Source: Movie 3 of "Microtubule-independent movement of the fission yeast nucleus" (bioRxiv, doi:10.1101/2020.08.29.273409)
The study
The authors film the nucleus in living, growing fission yeast (Schizosaccharomyces pombe), using drugs and mutants to ask what affects its position and behaviour during interphase.

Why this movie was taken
It compares cells carrying For3-3GFP (control) with cells carrying For3-I930A-3GFP, a point mutation in the actin-nucleating FH2 domain of the formin For3, which nucleates actin cables. Cells received MBC, which depolymerises microtubules, or DMSO (solvent control). Four labelled columns, left to right: for3-3GFP +DMSO, for3-3GFP +MBC, for3-I930A-3GFP +DMSO, for3-I930A-3GFP +MBC; two example cells per column. Cells were chosen as growing at one tip only. CRIB-3mCitrine (shown dark on light) marks growing cell tips, septa and the nucleus; the GFP tags are too faint to see. Maximum projections of Z-sections, one frame every 5 min, 25°C; the longest sequence lasts 225 min and sequences differ in length. MBC was added at least 15 min before filming. No clock or scale bar is visible in the frames supplied.

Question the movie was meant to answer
How does the position of the nucleus within the cell behave over time in each genotype and treatment?

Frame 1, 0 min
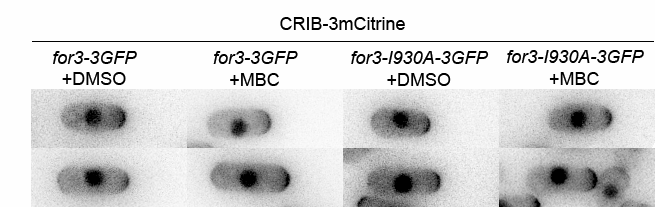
Each fission yeast cell is a walled rod that lengthens at its tips and must keep its single nucleus near the middle, because the nucleus helps set where the cell will later divide. In other work, interphase microtubule bundles attached to the nuclear envelope push against both cell ends and so centre the nucleus [PMC6829894]. Active Cdc42 at growing tips recruits and activates For3, which nucleates actin cables that extend into the cell and serve as tracks for myosin V transport. One-tip growth makes a good test: as one end extends, the cell's midpoint shifts toward it, so a nucleus that stays put becomes off-centre. MBC removes the microtubule pushing, and I930A impairs cable nucleation, so the four combinations ask what each system contributes to nuclear position.

All eight cells are in interphase, each with one rounded nucleus and no septum. CRIB, which binds active Cdc42, forms a cap at one tip, the growing end, while the opposite tip has little; its nuclear pool is unrelated to Cdc42 [PMC5106388] and simply serves here as a position marker. Six nuclei, including both in MBC controls, lie within about 2% of cell length of the midpoint, although one MBC control nucleus sits nearer the side wall. Both I930A nuclei in MBC already lie about 5% behind. At least 15 min without microtubules has therefore not displaced control nuclei along the cell axis; the small I930A offset may be chance or an early effect of the drug.

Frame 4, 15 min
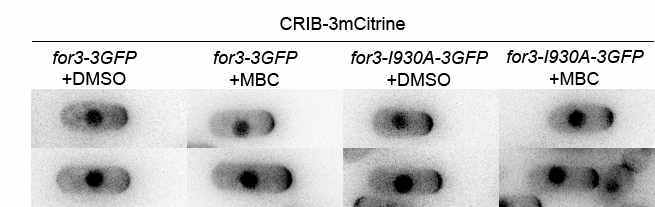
Growth is still polarised to one tip in all four conditions, so cells without microtubules or with crippled cable nucleation keep inserting membrane and wall there. Each cell has lengthened only slightly, and the CRIB cap stays at the same end throughout. The cell midpoint has therefore moved very little, making this a weak test of centring so far.

In DMSO, nuclei of both genotypes remain near mid-length. The MBC control nuclei also stay close to the middle; the one beside the side wall remains there, and its apparent advance partly reflects drift of the whole cell. In both I930A cells in MBC, the gap between nucleus and growing tip widens slightly, through tip extension and perhaps a small rearward nuclear shift. That could be the start of off-centring, but it is barely larger than frame-to-frame variation.

Beside the lower I930A MBC cell, a neighbour concentrates CRIB in a band, probably at a septum.

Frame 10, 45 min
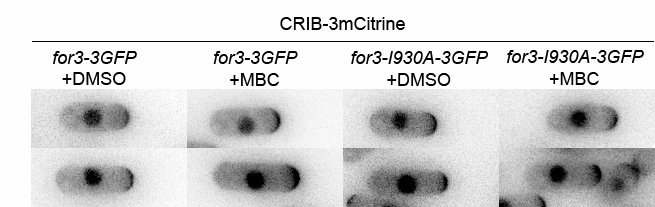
In control cells without microtubules, the nuclei now move with the growing tip, so a microtubule-independent process is probably carrying them. Over these 30 min the upper MBC control nucleus advances by roughly three-quarters of the CRIB-marked tip's extension and the lower by about two-thirds. The back end of the upper cell barely moves and that of the lower cell shifts less than its nucleus, so drift does not explain the advance. That is more than the half needed to stay central, and it carries the upper nucleus from slightly behind the midpoint to the midpoint itself.

In I930A cells in MBC, the nuclei advance by at most about a third of tip extension, so the gap to the tip widens in both; this fits a role for For3-nucleated cables. These cells also grew less, so the comparison is still weak, and the rearward shift suggested at 15 min has not continued.

In DMSO, nuclei of both genotypes stay near mid-length, as expected if microtubules centre them, though the two control nuclei have hardly moved yet and begin to lag slightly. Active Cdc42 remains at one tip in all eight cells, so growth polarity has not switched.

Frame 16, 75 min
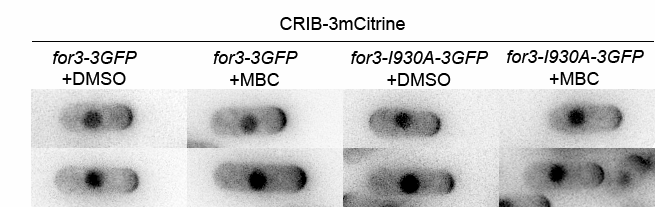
In I930A cells in MBC, the nucleus now fails to follow the growing tip, so losing microtubules and normal cable nucleation together appears to compromise nuclear positioning. The upper cell's nucleus slips back, mainly between 45 and 65 min, giving up the little ground it had gained, while its CRIB-marked tip keeps extending. It is back where it started in a longer cell, so it is now clearly off-centre, more than a tenth of cell length behind the midpoint. The lower nucleus stays almost in place as its slower-growing tip moves away, but its offset is smaller.

In control cells in MBC, both nuclei still advance, the upper by about half its tip's extension, which is what staying near the moving midpoint requires, and the lower by about 40%, so that it slips a little further behind. For3-nucleated cables probably support this movement, though the movie shows no actin and the way cables act on the nucleus is unknown here. Transport by myosin V along them is not a likely answer: in another movie from this study, cells lacking both class V myosins still move the nucleus with the growing tip in MBC.

With microtubules present, I930A nuclei advance by at least half the tip's extension and stay near mid-length, so the mutation alone does not prevent centring. Control DMSO nuclei advance by less than a third and sit only slightly behind the midpoint.

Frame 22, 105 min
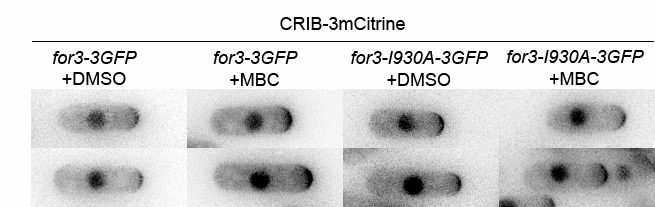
Nuclei in I930A cells without microtubules remain off-centre, so these cells neither correct the error nor visibly worsen it over these 30 min. The upper nucleus lies well behind the midpoint and the lower one modestly so. The upper cell's rearward shift has stopped, and both nuclei creep forward by a third to a half of tip extension, which only holds the existing offset. Their CRIB-marked tips extend only about two-thirds as far as those of MBC controls, so the midpoint has moved little and weak centring would be hard to distinguish from none.

The MBC controls now differ from each other. The upper nucleus advances nearly as far as its tip and moves just ahead of mid-length, whereas the lower nucleus advances by only about a third of tip extension and slips slightly further behind. The upper nucleus, which began beside the side wall, has also drifted gradually inward and now lies close to the cell's long axis. Microtubule-independent positioning, probably supported by For3 cables, therefore seems approximate rather than exact.

With microtubules present, nuclei of both genotypes stay near mid-length. The upper control DMSO nucleus advances by nearly half its tip's extension, which holds its small lag without recovering it, and the lower one moves little and falls slightly further behind. Microtubules thus appear able to centre the nucleus despite impaired cable nucleation, while tolerating small lags.

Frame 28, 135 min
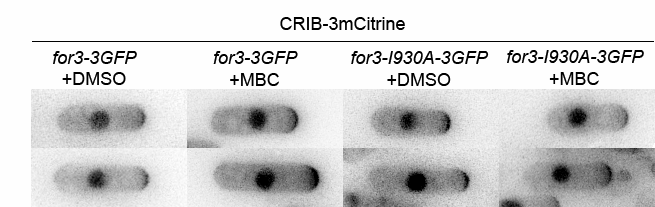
The I930A nuclei without microtubules stay off-centre, and nothing brings them back to mid-length. The upper nucleus holds still well behind the midpoint while its tip, under a thin CRIB cap, extends by about two-thirds of what it added in the previous interval, so the nucleus again fails to follow growth. The lower nucleus creeps forward by about half its tip's modest extension, which leaves its smaller offset unchanged; some weak forward movement may therefore remain, perhaps from residual For3 activity or another process.

In MBC controls, the lower nucleus advances nearly as far as its tip and recovers most of its earlier slip, while the upper advances by about half and stays slightly ahead of the midpoint. Microtubule-independent movement can thus reduce a lag, probably with help from For3 cables, although any movement toward the growing tip would do this for a nucleus lying behind the middle.

With microtubules present, nuclei of both genotypes advance by roughly half the tip extension. Both control nuclei keep their small lags, the upper I930A nucleus falls slightly further behind, and the lower I930A nucleus reaches about mid-length. Microtubule centring also tolerates small lags, in both genotypes.

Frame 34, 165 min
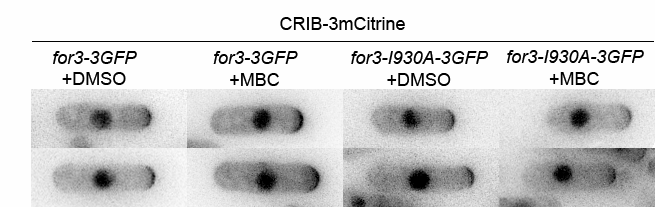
Microtubules can reduce a nuclear lag: in the lower DMSO control, the nucleus advances by about two-thirds of the CRIB-marked tip's extension and regains nearly half the distance it had fallen behind. The I930A nuclei with microtubules advance by less than half their tips' extension but stay near mid-length, slightly behind it, so centring there still does not need normal For3 nucleation.

In MBC, the upper control nucleus pauses, then shifts forward mostly around 150–155 min and ends further ahead of the midpoint. Microtubule-independent movement can therefore be uneven and overshoot, as might be expected if For3 cables draw the nucleus toward the growing tip rather than measure the cell's middle. The lower control's sequence ends at 140 min with the nucleus central; its stillness afterwards is a held last frame, not arrested growth.

In I930A cells in MBC, both tips extend modestly. The upper nucleus creeps forward by about two-thirds of that distance and the lower by much less, but the offsets hardly change. Some forward movement remains, but not enough to recentre them.

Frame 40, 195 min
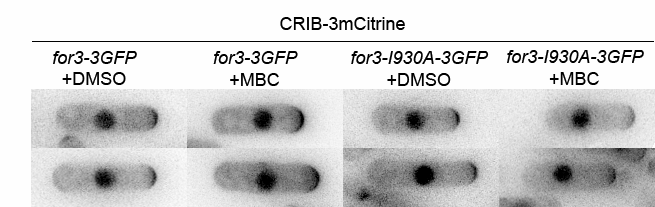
Microtubules still keep the nucleus near the middle of a lengthening cell, even with For3 cable nucleation impaired. In the upper DMSO cell of each genotype, the nucleus advances by more than half of its CRIB-marked tip's extension, staying only slightly behind the midpoint.

In the upper I930A cell in MBC, the faintly CRIB-marked tip keeps extending, but the nucleus creeps forward by less than half that distance and stays clearly behind the midpoint. Any remaining force there is too weak to recentre it.

The other five cells tell us little, because their sequences have ended and they show held last frames, not arrested growth. The lower MBC control had already stopped at 140 min and the lower I930A MBC cell at 165 min; the upper MBC control and the lower DMSO control stop at 170 min and the lower I930A DMSO cell at 175 min. The apparent jump of that last nucleus is a shift of its whole field. The upper DMSO control stops at 190 min. No cell has formed a septum.

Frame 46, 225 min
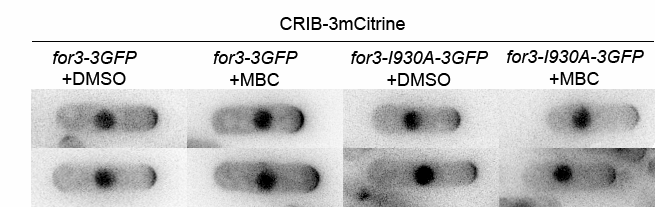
Without microtubules and with cable nucleation impaired, the nucleus again fails to follow growth. In the upper I930A cell in MBC, the weakly CRIB-marked tip extends steadily while the nucleus moves forward by only about a quarter as far. It falls slightly further behind the midpoint, so the weak forward creep of earlier intervals was not enough to centre it.

The upper I930A nucleus in DMSO slips slightly rearward in its last new frame, at 200 min, a single step too brief to call a trend. It and the other six cells then show held final frames, so they add no further test.

In their last states, both control MBC nuclei and all four DMSO nuclei lie near mid-length, the upper MBC control ahead by about 5% of cell length and the upper I930A DMSO nucleus about 6% behind after that last step. The upper I930A MBC nucleus lies about 12% behind, but the lower only about 7%, close to where it started, so it adds little. Microtubules and For3-nucleated cables thus probably provide overlapping positioning, either largely sufficient alone. With two cells per condition, slower growth in I930A MBC cells and no actin visible, how cables move the nucleus remains open.

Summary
A fission yeast cell that grows at one tip must move its nucleus forward by about half of each length increment to keep it central. At 0 min six nuclei lie within about 2% of cell length of the middle and the two I930A MBC nuclei about 5% behind, so 15 min or more in MBC had not displaced control nuclei. Active Cdc42, reported by CRIB, stays at the same tip throughout.

With microtubules, nuclei of both genotypes advance as cells lengthen; small lags appear and some shrink, as in the lower DMSO control from 135 to 170 min. In control cells without microtubules, nuclei advance visibly by 45 min and end central (lower cell, 140 min) or ahead (upper cell, 170 min). In I930A cells in MBC, the upper nucleus is clearly behind by 75 min. At 225 min it has moved forward by less than a fifth of tip extension, although its cell has lengthened about as much as the MBC controls. The lower nucleus lags only modestly.

Microtubules and For3 activity, probably through actin cables, thus seem to provide overlapping positioning. Seven cells end in held frames, starting between 140 and 200 min.

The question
The movie answers the question partly. Nuclei follow the moving midpoint in control DMSO, control MBC and I930A DMSO, but one of two clearly fails to in I930A MBC. Comparing 0 with 105 and 135 min shows this while all cells are live; 225 min shows it most strongly. That cell grew more slowly, but its total lengthening makes slow growth an inadequate explanation. The lower I930A MBC nucleus starts about 5% and ends about 7% of cell length behind, so alone it would not be convincing. In another movie from this study, for3Δ nuclei in MBC also stay nearly still while the tip grows, which supports the reading.

Two selected cells per condition cannot establish frequency or variability. Neither actin nor microtubules are visible, so how cables act on the nucleus remains open.

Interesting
1. Without microtubules, For3-dependent movement may follow the growing tip rather than find the middle. The upper MBC control nucleus ends ahead of the midpoint, after an uneven advance around 150–155 min. In a related movie of wild-type cells in MBC, a nucleus displaced toward the growing tip kept moving with it, by about three-quarters of tip extension, while one displaced to the other end did not move. Neither recentred. Confidence is moderate; relating nuclear speed to local cable density would test it.

2. The motor is unknown. For3-nucleated cables flow away from the tip [PMC2605553], opposite to the nuclear movement, and in a related movie cells lacking both class V myosins still move the nucleus with the tip in MBC. Cables might act through membrane links between nucleus and cortex. This is a guess; imaging cables, the nuclear envelope and endoplasmic reticulum together, with and without membrane-contact proteins, would help.

3. The upper MBC control nucleus starts beside the side wall and lies near the cell's long axis by about 105 min. Centring across the cell's width may also work without microtubules. Confidence is low, because this is one cell in projection; displacing nuclei sideways in MBC, with and without For3 activity, would test it in 3D. By contrast, the fading CRIB cap of the upper I930A MBC cell is probably not a loss of active Cdc42, because its cytoplasmic signal fades nearly in parallel, as bleaching would produce.

